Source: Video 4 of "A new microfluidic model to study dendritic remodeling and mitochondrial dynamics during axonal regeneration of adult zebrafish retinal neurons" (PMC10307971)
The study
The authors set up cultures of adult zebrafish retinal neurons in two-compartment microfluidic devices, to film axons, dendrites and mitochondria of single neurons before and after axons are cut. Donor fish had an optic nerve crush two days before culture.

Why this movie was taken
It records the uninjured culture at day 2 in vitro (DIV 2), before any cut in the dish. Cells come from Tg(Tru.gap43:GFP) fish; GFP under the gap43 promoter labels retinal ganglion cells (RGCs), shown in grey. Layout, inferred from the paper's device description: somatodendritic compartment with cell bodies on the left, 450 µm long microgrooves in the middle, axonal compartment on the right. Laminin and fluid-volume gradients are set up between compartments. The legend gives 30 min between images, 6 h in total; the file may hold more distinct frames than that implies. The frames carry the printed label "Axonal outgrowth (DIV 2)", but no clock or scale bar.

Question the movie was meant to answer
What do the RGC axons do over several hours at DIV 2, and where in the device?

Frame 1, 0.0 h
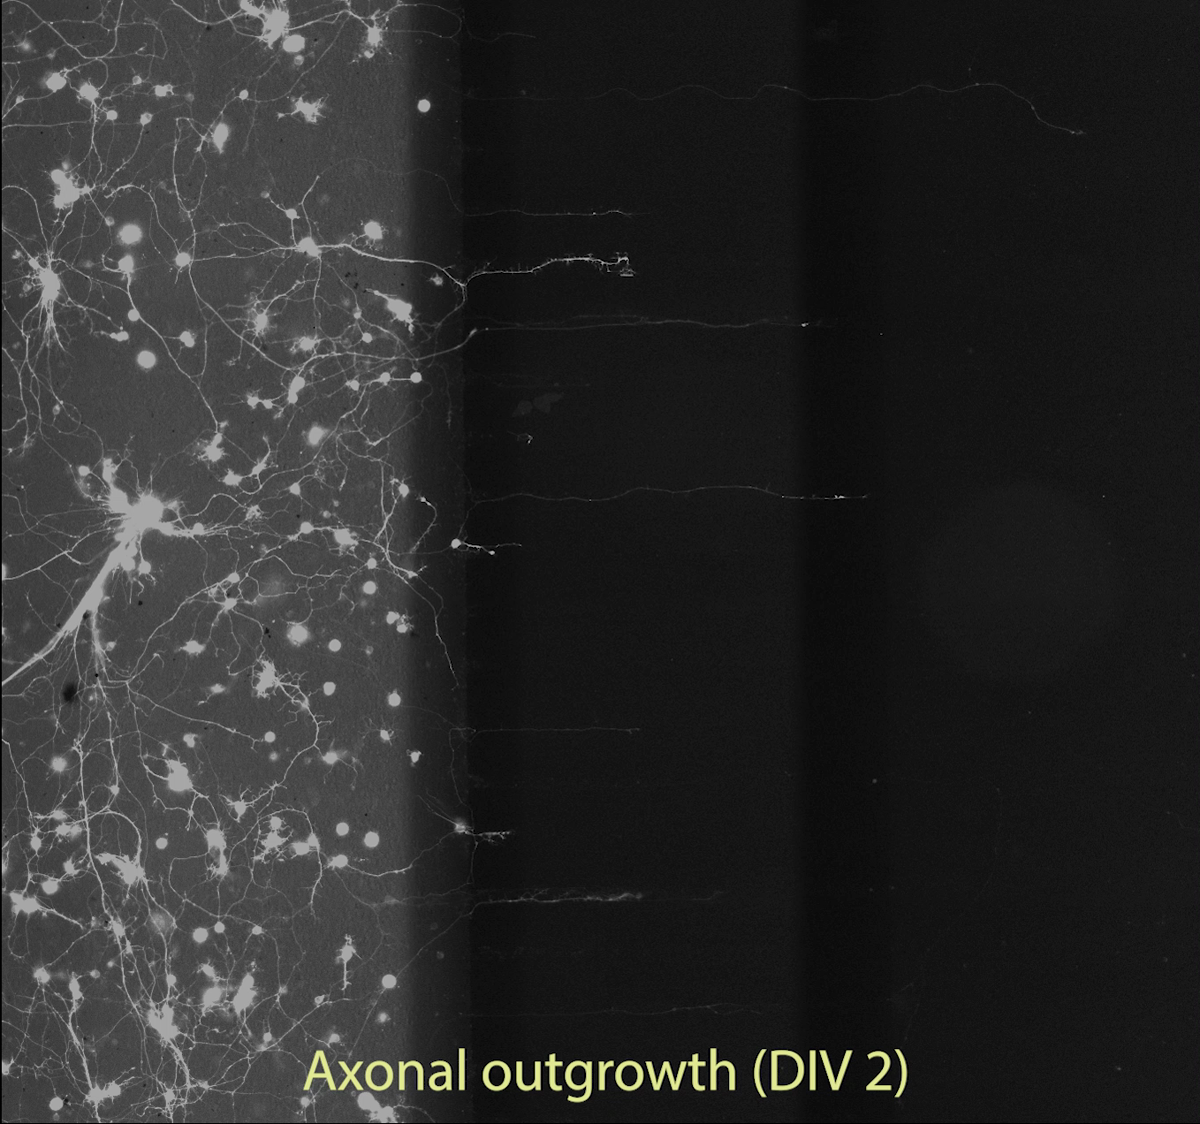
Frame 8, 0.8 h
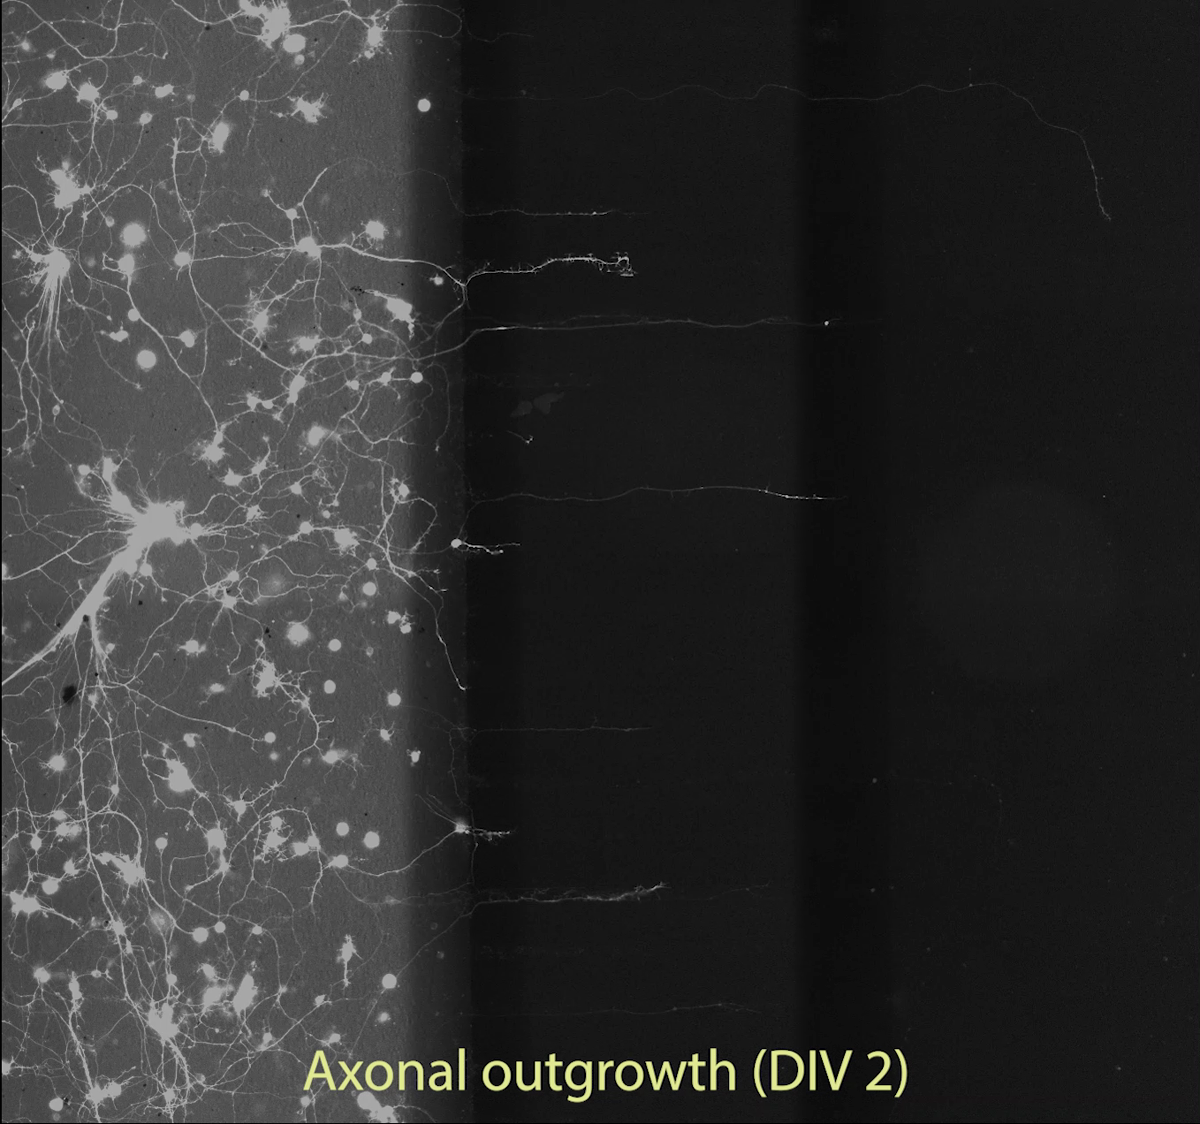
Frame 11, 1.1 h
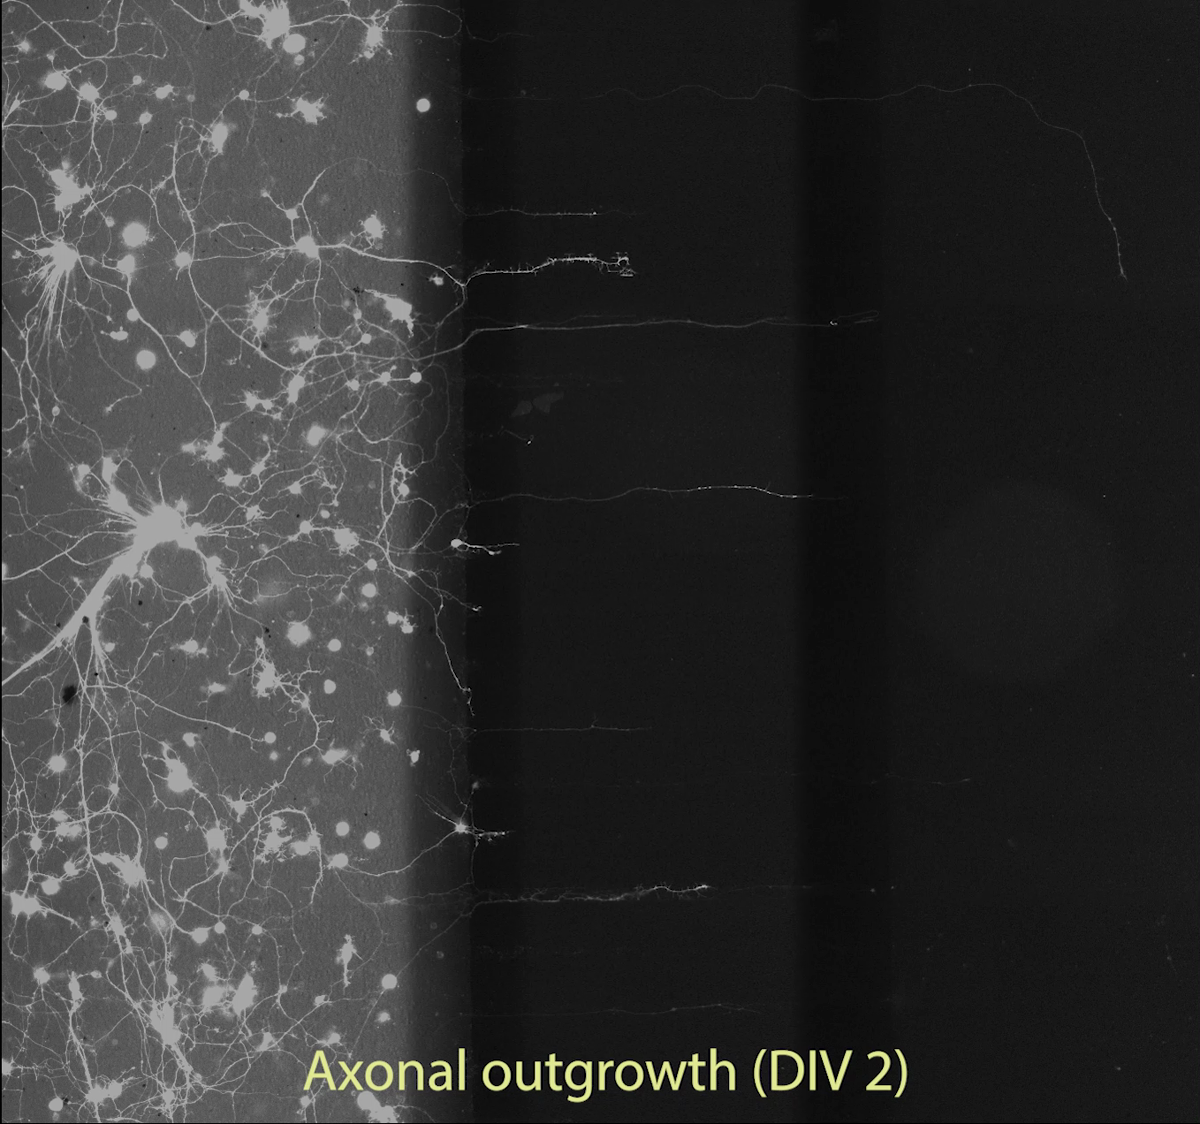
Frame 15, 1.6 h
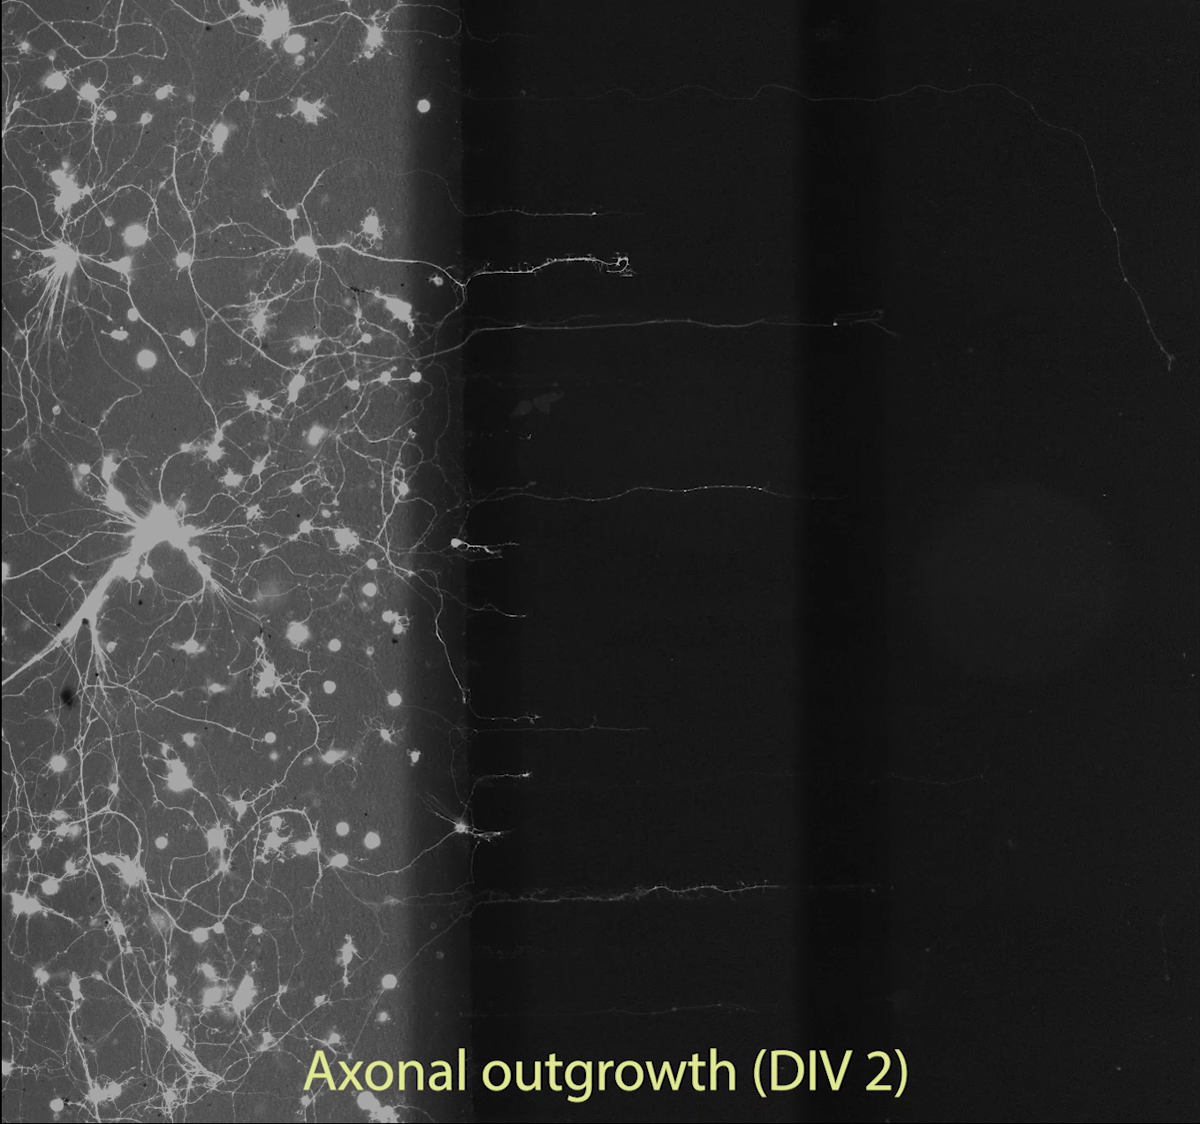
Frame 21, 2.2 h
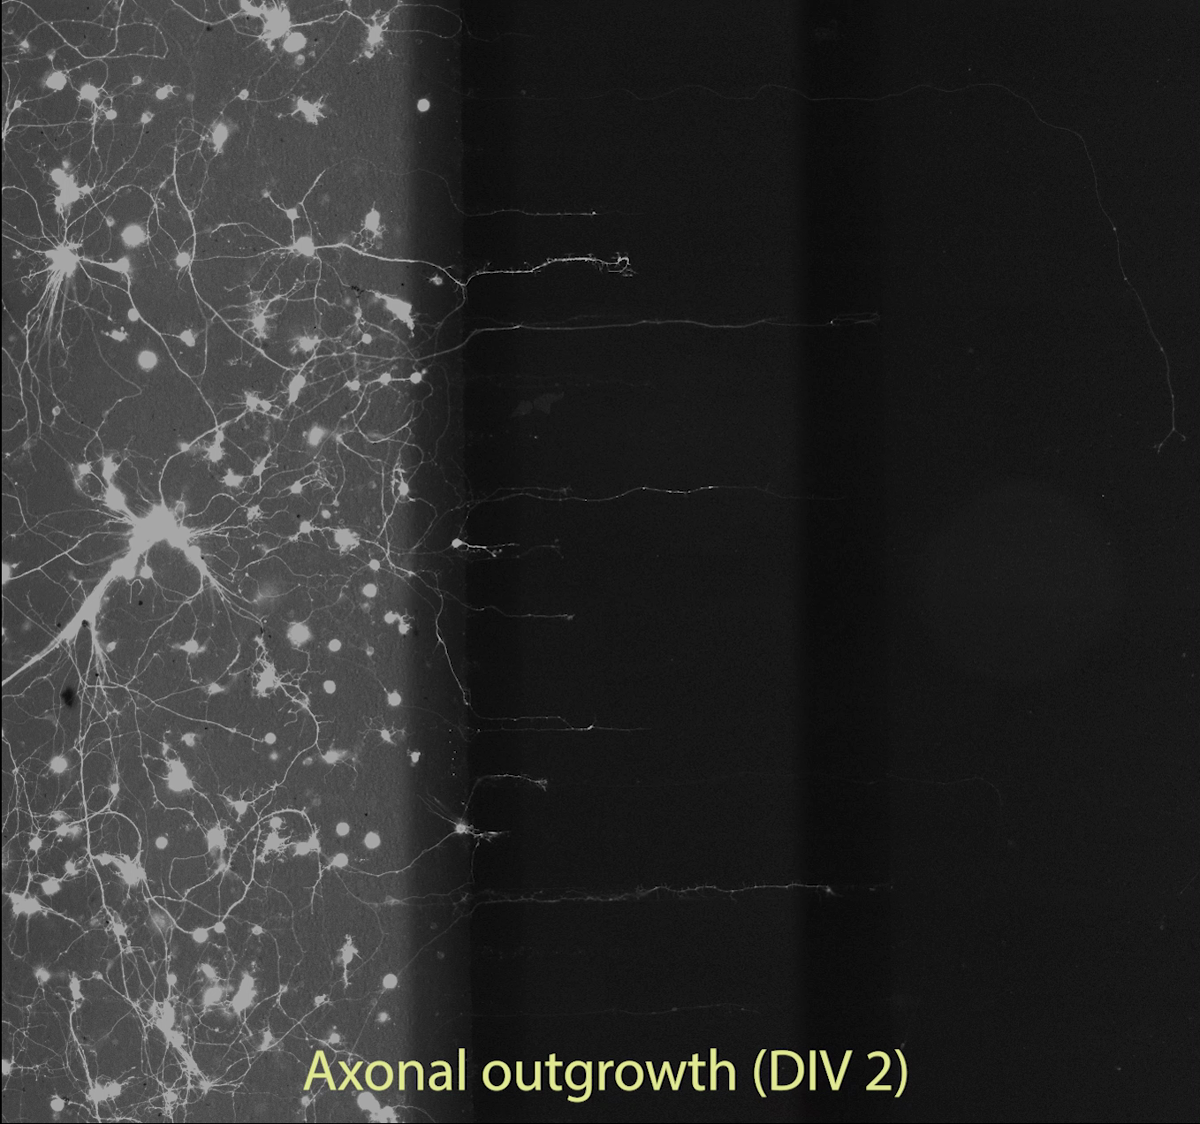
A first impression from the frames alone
A small soma cluster merges into the largest cluster, and a cell mass later returns to nearly its starting place. Seen: a small cluster slides into the largest cluster by 1.6 h while its trailing neurites straighten. From 4.1 to 5.2 h a lobe travels out along the same fan. By 5.6-6.0 h a distinct mass with its own radiating neurites sits close to where the small cluster began, while the main body compacts away from it. Inference: these may be the same cells making a round trip on one set of neurites, so the merger was a reversible docking rather than a fusion. A lasting anchored fan could serve as a track in both directions, or tension could swing between the two ends. Simple one-way tension predicts only coalescence and does not easily explain the return. Identity across the merged period cannot be established here, because the signal inside the cluster is saturated.

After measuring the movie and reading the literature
Cell mass leaves cluster where others docked
In one dish of adult zebrafish retinal neurons, two cell bodies slid about 70 µm to the edge of a big cluster, and some two hours later a mass two to three times larger left from the same spot on a different heading; a dark speck hints that it carried the same cells, but that is not proven.

Cultured neurons tend to gather into clusters. The reader saw a small group join the largest cluster and a mass later return, and suggested one set of cells making a round trip on a lasting neurite fan.

Two results go against that. The outgoing mass covers 412-518 px against 152-180 px for the two incoming somata, so it is not simply the same pair unless they spread. And it does not come home: it stays ~45-57 µm from the start and leaves about 36 degrees off the incoming path. The decisive tests, nuclear tracking and cutting neurites, cannot be run on this file.

The basic sequence is nevertheless real, in 1 of 1 event. The file holds 13 images at 30 min, with drift of at most 0.4 px. Two somata travel ~70 µm and are docked by 2.0 h. A particle on the far end of their fan is dragged 3.8 px inward at 1.5 h and has mostly recovered by 3.0 h, a sign of load and release. The bulge stays on the cluster's edge until 3.5 h, and by 4.0 h a soma-thick mass is leaving that spot. Of 68 other objects followed throughout, none made such an out-and-back trip.

Is the incoming pair inside the mass? A dark speck appears to ride in with the pair, stays on the bulge to 3.5 h, and has a match on the mass at 5.0 h, in 1 of 5 outgoing images. No other non-recurring spot in the compartment is as large and dark. I put this at about 60%, with extra material likely added.

The cause is untested. The fan had relaxed and its anchor barely moved during the exit, which speaks against the fan pulling. The mass heads for two other cells; one, still for 3.5 h, extends a process at 4.0 h and comes 24 px nearer by 4.5 h. Mutual attraction fits, but the mass was moving no later than that cell, one link existed earlier, the small cell backs off at 5.0 h and the mass itself retreats afterwards. Independent migration remains a strong rival: in movie 3 a lone soma reverses. No other opened movie shows an exit (0 of 4).

The source paper reports migration into clusters, not exit (figures 2-4). The nearest work, PMC3222678, describes merging with neurite bundling at the same culture age; I found no exit there within a limited search. What is left is one ambiguous event, worth a modest follow-up.

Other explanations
1. Different cells come out (~40%). For: area 2-3 times larger, GFP clipped at ~167 grey, speck unseen for two images. Against: same exit site, matching speck at 5.0 h.
Causes of the exit:
2. Autonomous migration (~30%). For: movie 3 soma reverses without merger; mass moves as early as the partner does. Against: simultaneous approach of the small cell.
3. Two-way track on the same fan (~15%). For: the fan persists. Against: path differs by ~36 degrees; the fan gathers into a kinked node near (220,610) ahead of the mass.
4. Tension swinging back along the fan, or push from the compacting main body (~15%). For: fan loaded at 1.5 h; main body shrinks its spread as the mass leaves. Against: the anchor had relaxed by 3.0 h and then moved only ~1 px, inward, during the exit. Relaxation could also mean the fan lengthened.
5. Neurites bundling only, or a drift/display artefact (<5%): excluded by thickness and by fixed static particles.

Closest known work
Nearest: PMC3222678 (opened), rat hippocampal neurons on patterned surfaces, time-lapse. Same: small clusters migrate and merge at DIV 2-3 with neurite bundling, tension proposed; neurites touch 'and depart again' in earlier stages. Differs: passages read describe clusters merging only. Left as new: one apparent exit of a mass from a docking site.
PMC4154651 (opened): cortical clusters form by 'pulling forces exerted by the neurites'; no exit in passages read.
PMC8129100 (opened): neuron-driven contraction and clustering in 3D; no exit in passages read.
PMC11790904 (opened): leading-process extension raises membrane tension and triggers somal translocation in olfactory interneurons; a candidate mechanism for migration, but not about clusters.

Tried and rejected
Drift: at most 0.4 px. Held frames: 56 to 13 images, corrects times, does not create motion. Return to origin: not supported. Mass equals the incoming pair: area test came out against. Neurites only: rejected by thickness. Fan tension pulling the mass out: anchor test against. Speck as chance gap: no equal non-recurring spot elsewhere, but only one image on the outgoing mass. Generality: 0 of 68 tracked objects made a comparable out-and-back trip. Resolving cells inside the cluster: impossible, signal clipped.

